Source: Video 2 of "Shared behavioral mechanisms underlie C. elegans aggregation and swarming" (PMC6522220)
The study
The authors film groups of C. elegans feeding on a bacterial lawn, track individual animals, and compare the tracks with agent-based simulations to ask which individual behaviors shape what the group does. They compare npr-1(ad609) loss-of-function mutants with the laboratory strain N2.

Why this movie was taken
In bright field, overlapping worms are hard to tell apart, so the pharynx was labeled with GFP (myo-2p::GFP). Each small bright mark is the pharynx of a worm; the rest of the body and the food are unlabeled. This is a single-panel sample recording of npr-1 mutants, shown in gray: about 40 young adults on a thin patch of E. coli OP50 on agar. In some experiments 1-3 of the 40 worms carried a red body-muscle marker instead, recorded in a separate channel; whether this applies here is not stated. Plates were vibrated gently for 10 s to disperse the worms, and imaging began 20 s later. Recordings were 1 h at 9 Hz with a 1.25x objective, at 21°C; the movie plays at 90x normal speed. No clock or scale bar is visible in the frames supplied.

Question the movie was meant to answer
How are the worms distributed over the food, and how do their positions and movements, individually and as a group, change over time?

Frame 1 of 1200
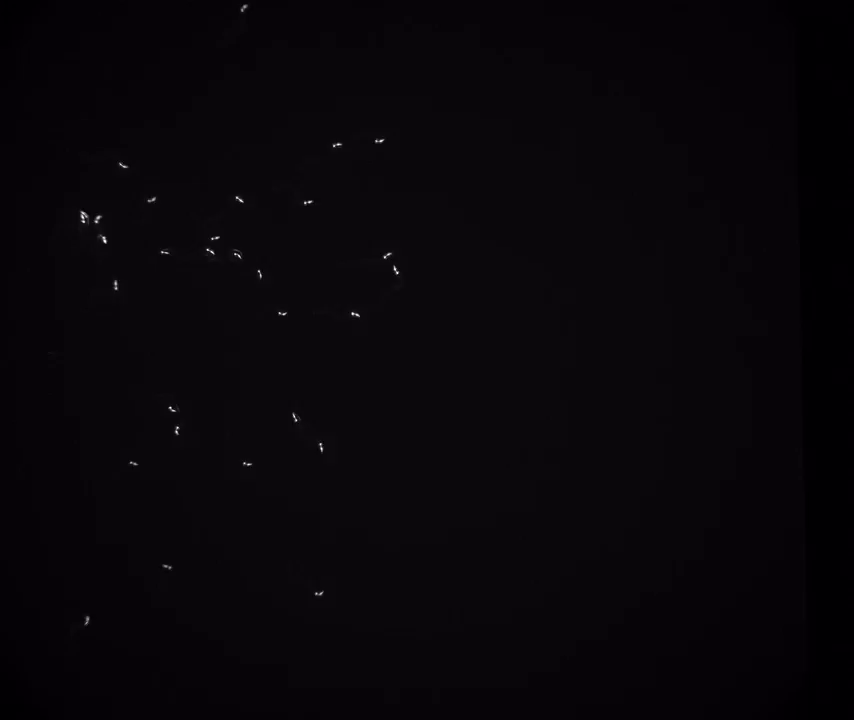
Each two-lobed GFP mark is one worm's pharynx, the muscular pump that draws in bacteria. The myo-2 promoter drives GFP in its muscle, and the two bright spots are probably the metacorpus and terminal bulb. The mark therefore gives head position and rough body-axis orientation, while the rest of each worm, about 1 mm long, goes unseen.

These worms lack NPR-1, a neuropeptide receptor. In other work, NPR-1 signaling restrains the RMG interneurons, a hub that gathers input from oxygen-, pheromone- and touch-sensing neurons. Without that brake, worms on food move faster, avoid ambient oxygen and tend to aggregate, whereas N2 worms mostly feed alone. The recording tests how individual choices of speed, reversal and turning on meeting neighbors shape the group.

At the start the population is dispersed, as expected soon after the vibration. Roughly 30 pharynxes are countable, fewer than the 40 or so worms plated, so some are probably overlapping, unlabeled in this channel or out of view. Most heads are well separated and point in varied directions. A few lie close together, notably a small group at one flank, but closeness in a single frame cannot distinguish attraction from chance. The worms occupy about half the field; the lawn edge is invisible, so I cannot say whether this follows the food.

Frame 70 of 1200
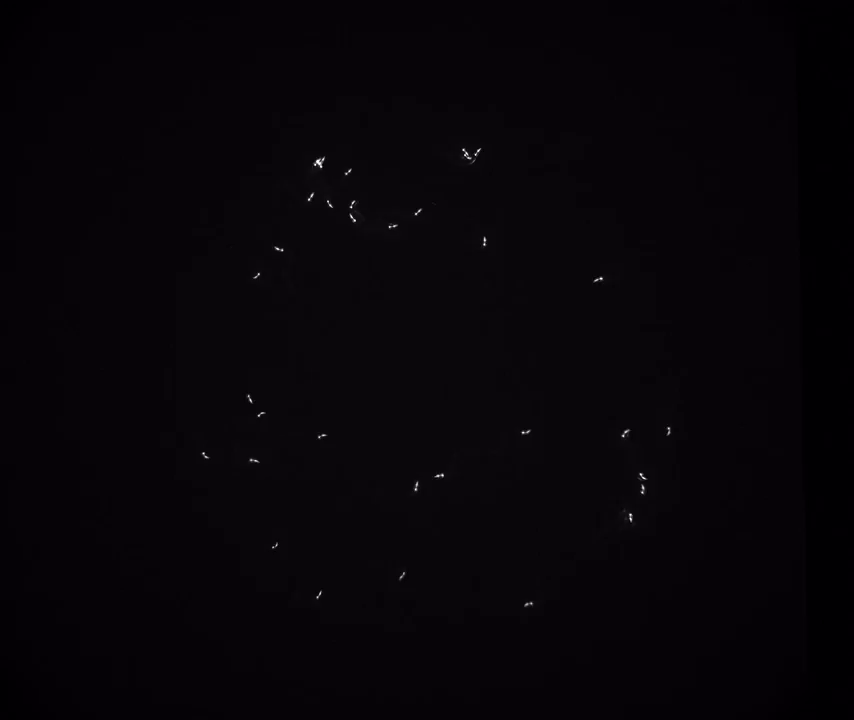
The worms crawl onto one circular area, roam it fast and, by the end of these roughly three and a half minutes, start to collect into small groups. At first every visible head lies to one side and more than a third are outside that circle; by about 75 seconds none are, and both halves are occupied. Meanwhile individuals move in different directions and a few stragglers lag outside, so the shift looks like crawling rather than plate movement. The circle, roughly seven body lengths across, is probably the unlabeled lawn, since very few heads are seen beyond it afterwards. In other work, worms meeting a lawn edge usually reverse or carry on inside rather than leave (PMC10752585).

Pharynxes scatter and re-pair in new combinations throughout, so most early encounters are brief. Near one end of the circle, a loose gathering breaks up and two tighter groups follow: one of overlapping pharynxes, the other with at least three heads converging. Such contact may favor slowing or reversing back toward neighbors, but whether these groups last is not yet clear.

The remaining worms mostly lie around an emptied center, with heads about twice as dense near the circle's rim as inside. In other work, npr-1 mutants aggregate at food borders (PMC12665682), where thicker bacteria deplete oxygen, which could explain this ring.

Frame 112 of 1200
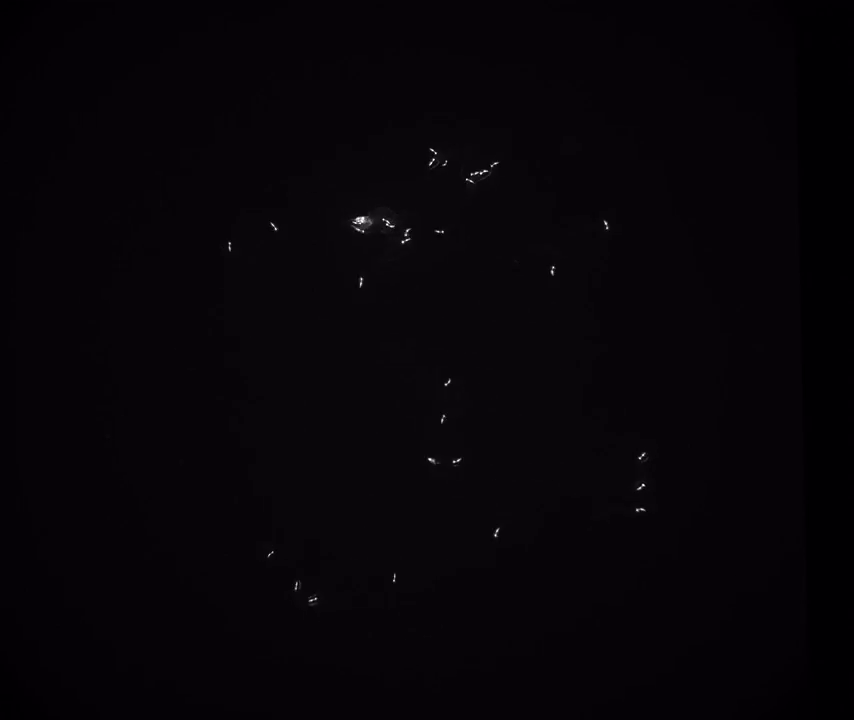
The worms have now built a cluster that outlasts its own membership. The two tight groups from the last note broke up within about twenty seconds, but worms from the loose gathering beside them converged into a new cluster. It holds nearly the same place for the rest of these two minutes. Its pharynxes keep rearranging: the group loosens into two neighboring knots late on, then packs tightly again, with overlapping heads and faint glow probably outlining stacked bodies.

Such persistence suggests worms linger inside and turn back on leaving, so exits are offset by returns and new arrivals. In other work, npr-1 mutants slow among neighbors and reverse at cluster edges; oxygen consumed by packed bodies could reinforce this, though neither is resolvable here.

Nearby, scattered worms line up and then form a second, chain-like group. Some solitary worms cross the center, but heads outside the cluster remain about twice as dense near the rim of the occupied circle as inside it, so the border-ring reading holds.

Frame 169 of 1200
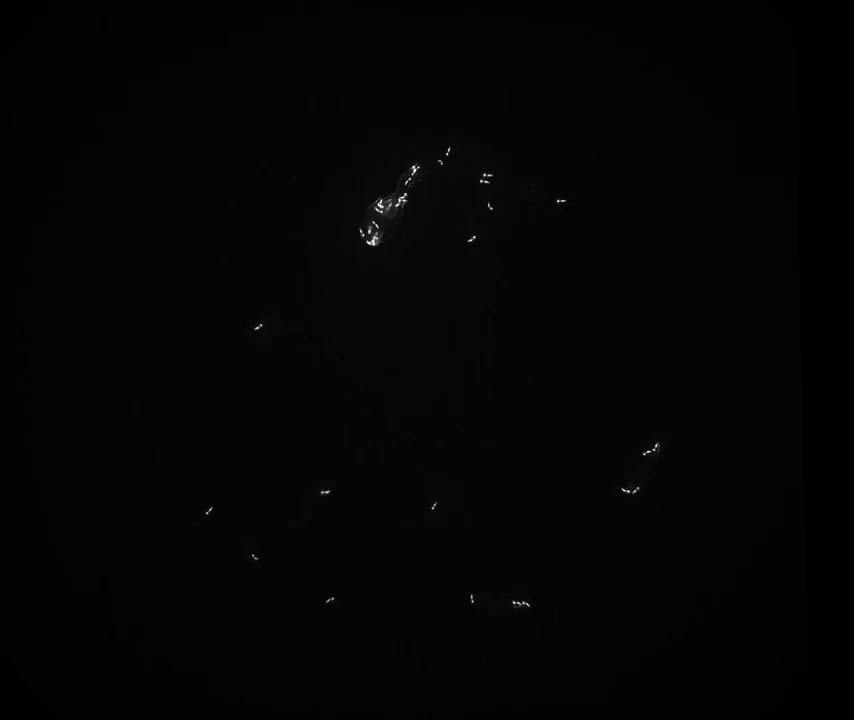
The main cluster persists and grows over these nearly three minutes, and neighboring worms now join it end to end. Its heads repeatedly sort into two groups at opposite ends, with faintly outlined bodies bridging the gap, so the worms probably lie alongside one another, many facing opposite ways. Heads at the rim would meet fresher air first. If rising oxygen there triggers reversal, as work on npr-1 mutants suggests, a worm could back into the pile without fully leaving, though single reversals are not resolved here.

The smaller group beside it tightens, scatters, tightens and scatters again before a file of heads links it to the cluster's nearer end. Small groups seem easier to lose, probably because a departing worm has fewer neighbors to contact. The cluster also swings and lengthens toward these newcomers, consistent with turnover at its edges.

The remaining worms still crowd the rim of the occupied circle, and the center is nearly empty by the end, which further supports the border reading.

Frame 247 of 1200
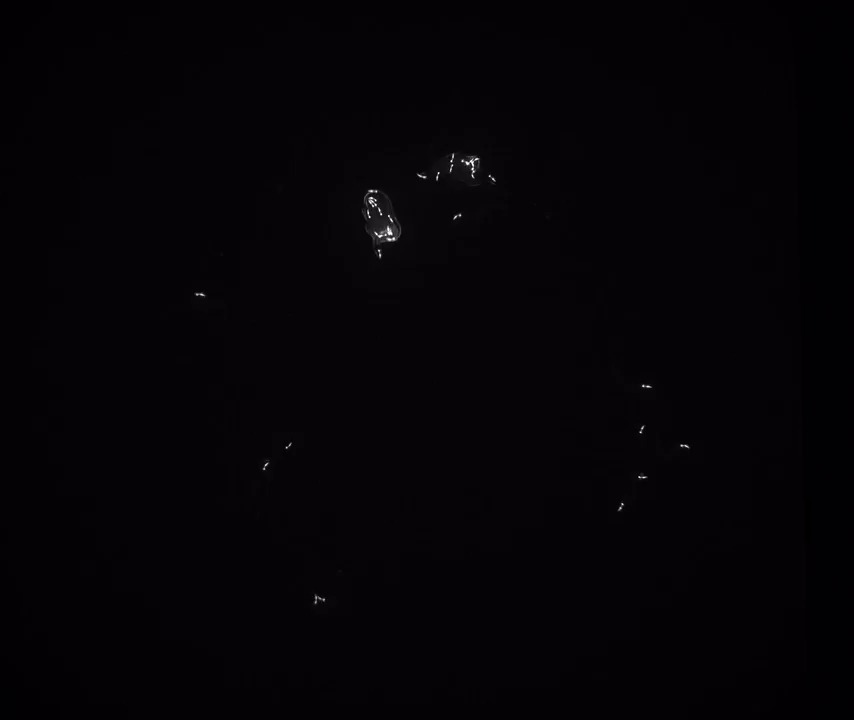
The end-to-end link does not become a merger. Over these nearly four minutes, the file of heads first stretches into an arc beside the main cluster, then condenses into a separate second cluster of about ten heads. The earlier joining was therefore transient. The nearest heads of the two clusters are now less than a body length apart, with single worms beside and between them that could be exchanged, though I cannot follow individuals from one to the other.

The main cluster thins, mixes its heads throughout, then re-forms a compact oval with heads at both ends and bodies curving along its rim. It stays nearly in place, so its worms remain active without carrying the group away. The second cluster loosens and tightens repeatedly but does not disperse, unlike a handful of worms on the far flank that gather, thin to a single head within about a minute and then loosely refill. This fits larger groups offering leavers more chances to re-contact neighbors.

Most solitary worms still travel around the rim of the occupied circle, where heads are several times denser than in its nearly empty middle. That further supports a border preference, perhaps for thicker, lower-oxygen food.

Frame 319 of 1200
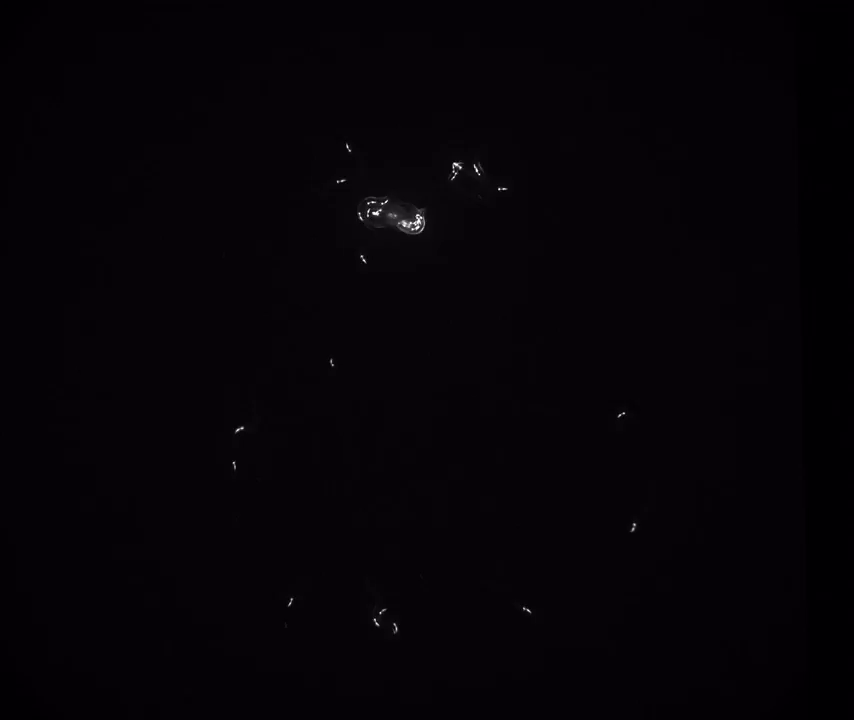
The main cluster exchanges members with its surroundings yet holds its place for these three and a half minutes. It turns and shortens, then loosens into a long, ragged band ringed by single worms. Some of these are probably newcomers, because a spread-out trio had been advancing from the flank. Singles then appear farther out along that flank, suggesting departures too, though identities are lost. The cluster tightens again into two lobes of heads joined by a glowing midsection, likely stacked bodies. It has paired ends like this before, so this need not mean it is splitting.

The second cluster fares worse: it thins, divides into a pair and a trio, and ends as a few close heads. That weakens my earlier impression of its stability but fits small groups retaining leavers poorly. Its lost members could have joined the larger cluster, but no transfer is resolved. Elsewhere, a few worms gather at the far border, while one crosses the interior.

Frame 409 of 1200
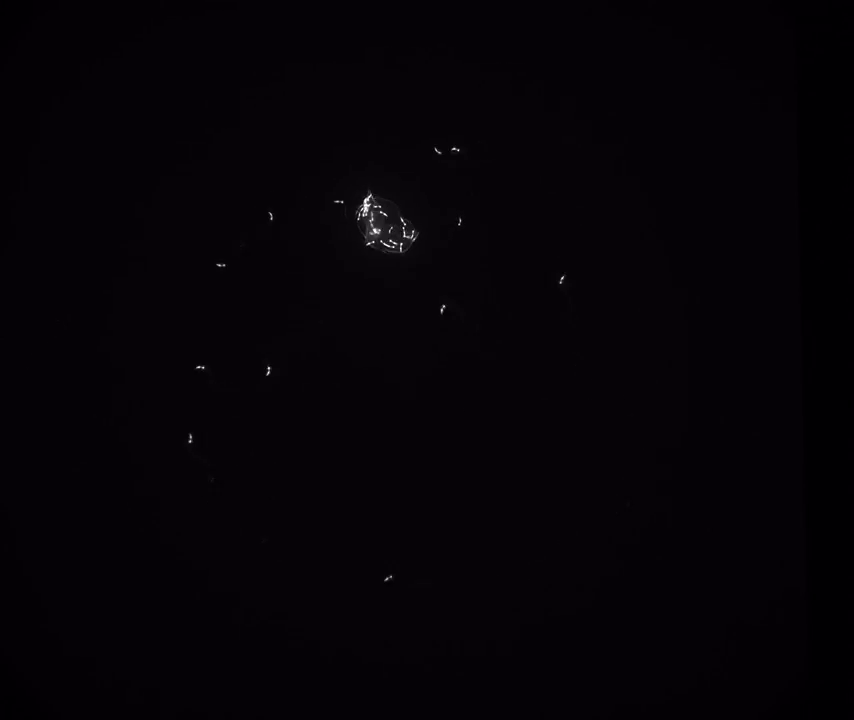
The main cluster is now gaining members overall. Over these four and a half minutes the worms outside fall from about 18 to 12, while its two narrow lobes fill out into a broader oval with roughly 20 countable heads. Recruitment is probably most of this, although overlap makes the inside count uncertain. Early on, a few heads project from one end and are soon back within the mass, as either joining worms or aborted exits would appear.

The heads keep re-sorting, sometimes into two ends and sometimes around the rim, and the long axis swings while the center barely shifts. Worms therefore keep moving inside, with entries and exits at the edge probably reshaping the cluster.

The remnant of the second cluster briefly opens into an arc of about five worms, then shrinks to a loose pair, and the far-border gathering disperses too. This supports weak retention in small groups. Single worms still circulate, some now through the interior, so any border preference is not strict.

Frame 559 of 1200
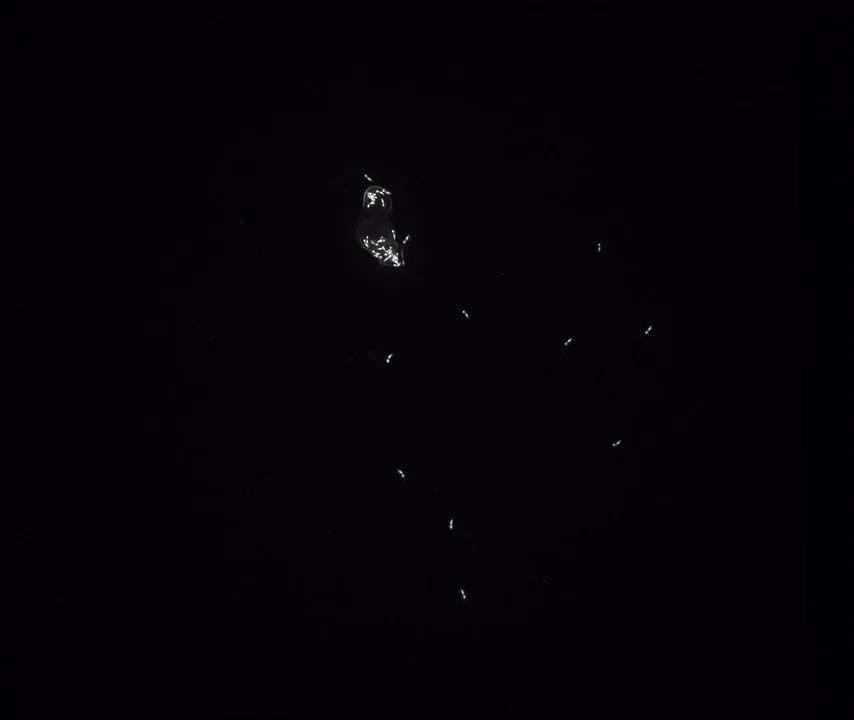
The main cluster has stopped growing and appears to be near a steady exchange with the roaming worms. Over these seven and a half minutes, about 11 to 13 worms stay outside at each time examined, so the recruitment I described last time has leveled off. Arrivals probably now roughly balance departures: short files and pairs of worms repeatedly appear beside the cluster and are gone by the next view, but no competing cluster forms.

The cluster rounds up, stretches into two lobes, turns ragged and stretches again along a different axis, all near the same spot. It ends as a dumbbell, with a small group of heads at one end, a larger one at the other and faint bodies between. Active worms are probably pushing outward while contact, and perhaps low oxygen inside, keeps them returning. Earlier two-lobed shapes recompacted, so this need not be a split.

Several solitary worms cross the interior, so any border preference is loose.

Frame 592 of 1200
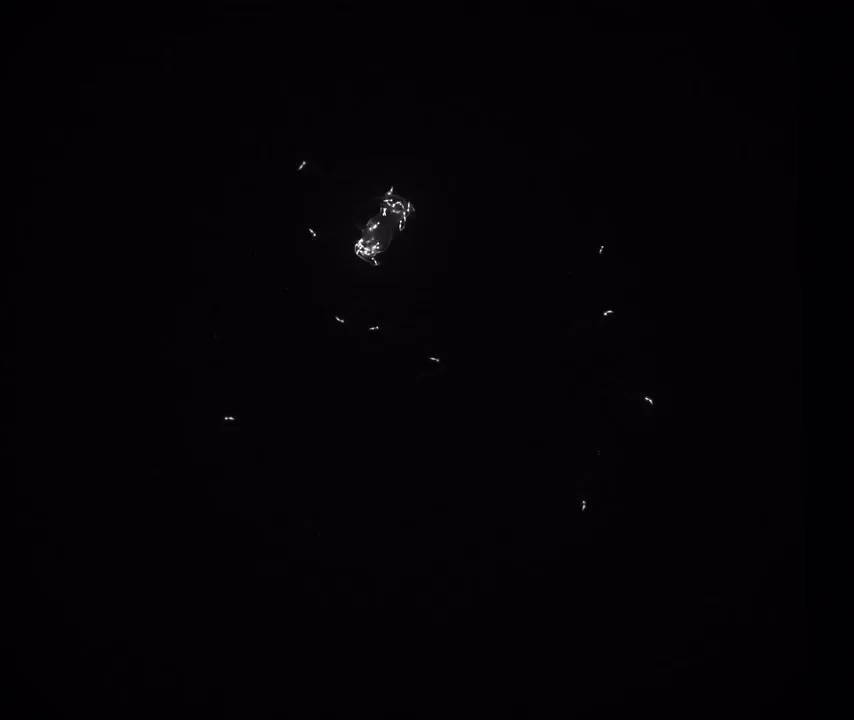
The dumbbell did not split. Within about 20 seconds worms had refilled its waist, so the two ends were a passing arrangement of heads within one group. Over these roughly 100 seconds the cluster necks, rounds into a compact mass, opens with several heads projecting from its edge, then stretches along a swung axis with heads again mainly at both ends. Its center barely moves. Worms probably push outward in many directions, while reversals and renewed contact at the edge keep pulling them back.

About 10 to 12 worms remain outside throughout, supporting the near-balance of arrivals and departures. Several singles and a close pair appear near the cluster, and a few worms gather briefly at the far flank, but neither becomes a new cluster.

One solitary worm stays in place on one flank for the whole stretch, shifting by less than a third of a body length and changing mainly its orientation. Its pharynx is shorter than the others and carries about half their GFP signal, so it is recognizable as one individual, perhaps a smaller animal or a weaker expresser. It may be feeding locally, showing that not every lone worm roams, but it may not represent the rest.

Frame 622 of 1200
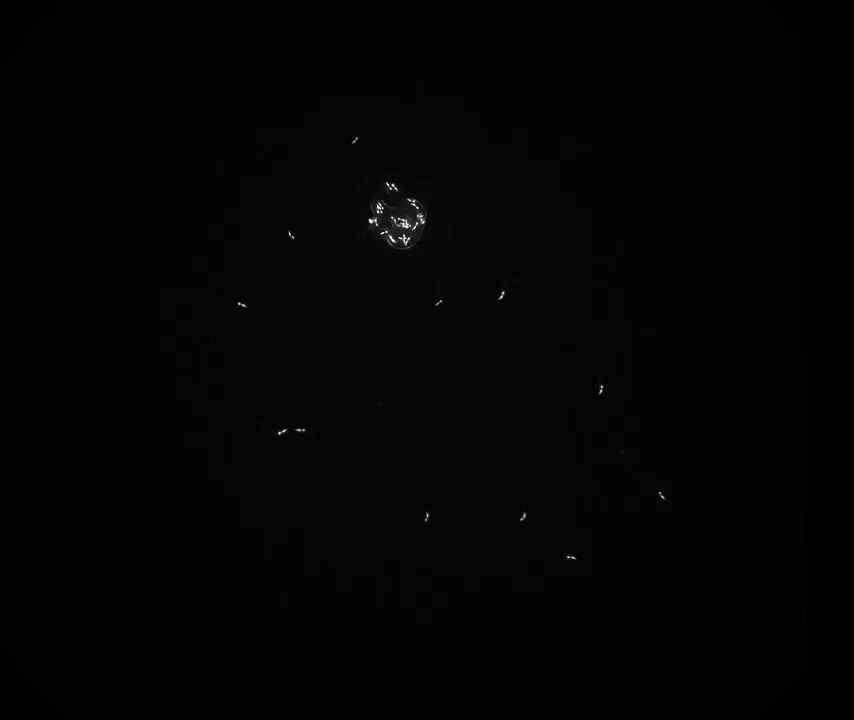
Worms gather the stretched cluster back into a compact group, then spread more evenly within it, all in about 90 seconds. One end tapers to a narrow file of heads at first, but that end is drawn in within roughly 15 seconds. Its members probably backed or turned into the mass rather than peeling off, since no matching burst of singles follows. The group then rounds up, with glowing body outlines curving along its rim.

Heads no longer sit only at the ends: they scatter through the group, then form a rim plus a central knot. That weakens my earlier suggestion that rim heads reflect fresher air, since interior heads are just as easily seen. Late on, one and then two heads project from the same side, as leaving or arriving worms would.

About 10 to 12 worms stay outside, so numbers remain near balance. Near the cluster's inner side a lone head keeps appearing at almost the same spot, either one lingering worm or successive passers-by. Most others roam, chiefly along the periphery.

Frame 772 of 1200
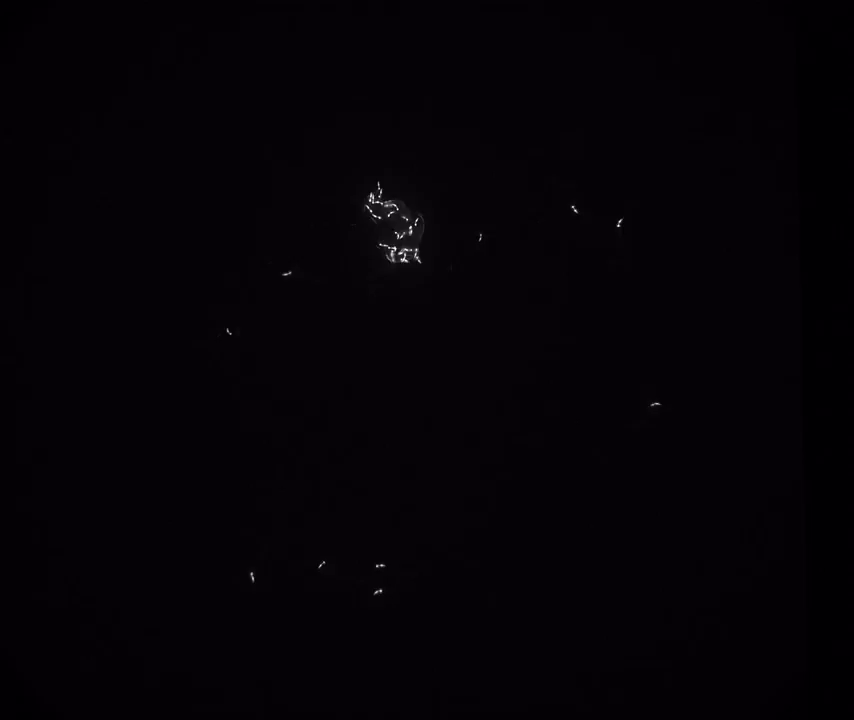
The cluster holds its membership and its place for another seven and a half minutes, although its worms keep rearranging. They form two lobes within about 75 seconds, round up with several heads protruding, then pack tightly. A small bunch of heads next juts from one side, and the group ends stretched and ragged, with heads densest at one end. With about 10 to 12 worms outside at every view, the bunch was probably either retained or offset by arrivals. The center shifts by only a fraction of the cluster's width, so food beneath it is probably not yet scarce enough to move the group.

About three roamers gather loosely in the interior, roughly one body length from the cluster's edge, and have dispersed within about 25 seconds. Proximity without sustained contact apparently does not hold them.

The lone head near the cluster's inner side is soon absent from its spot, which favors passers-by over one long-lingering worm. A small, dim pharynx like the one seen parked earlier now stays near the rim of the occupied circle for minutes at a time, so that worm probably dwells alone repeatedly. At the end most roamers are peripheral, four of them along the far side.

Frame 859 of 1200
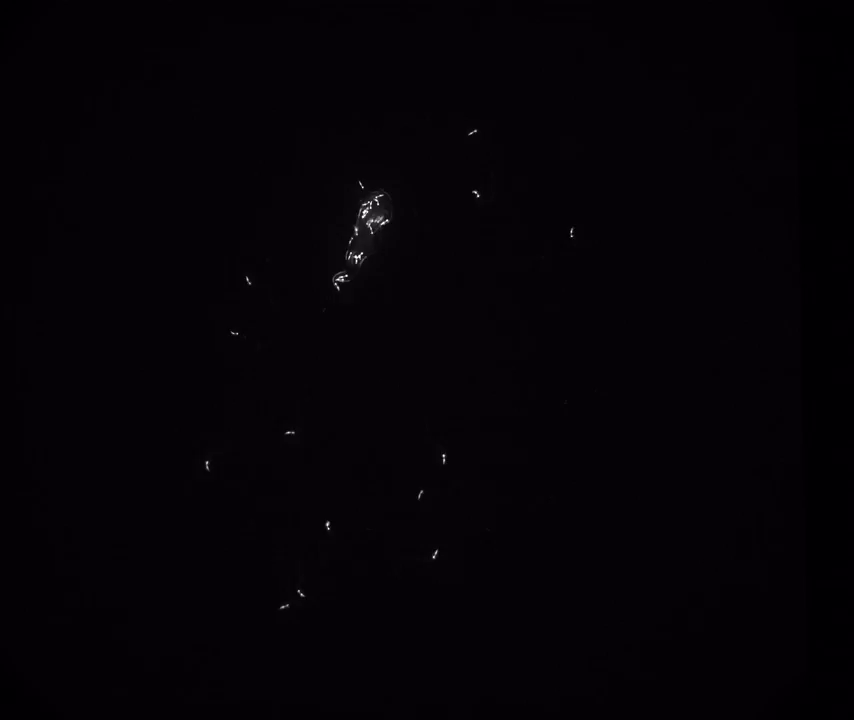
The cluster now sheds and regains worms in small groups, and it ends this four-and-a-half-minute stretch drawn out toward one of them. Within about 45 seconds its head-dense end is gone: the main body is compact, and about five worms, some bunched, lie just outside, so part of that end probably peeled away. By the next view the cluster again reaches into that area and only about 11 worms are outside, suggesting most were recaptured, though identities are lost.

The worms then form two lobes and repack. Later a short file of two or three heads lies against another flank, and the cluster soon tapers that way into a narrow neck ending in a knot of about four heads. Contact among neighbors could draw others along, making this a first step toward splitting or moving, but earlier necks were drawn back in.

About 13 worms are now outside, slightly more than before, so a small net loss is possible. Several roam across the interior, so their recent return to the periphery was temporary.

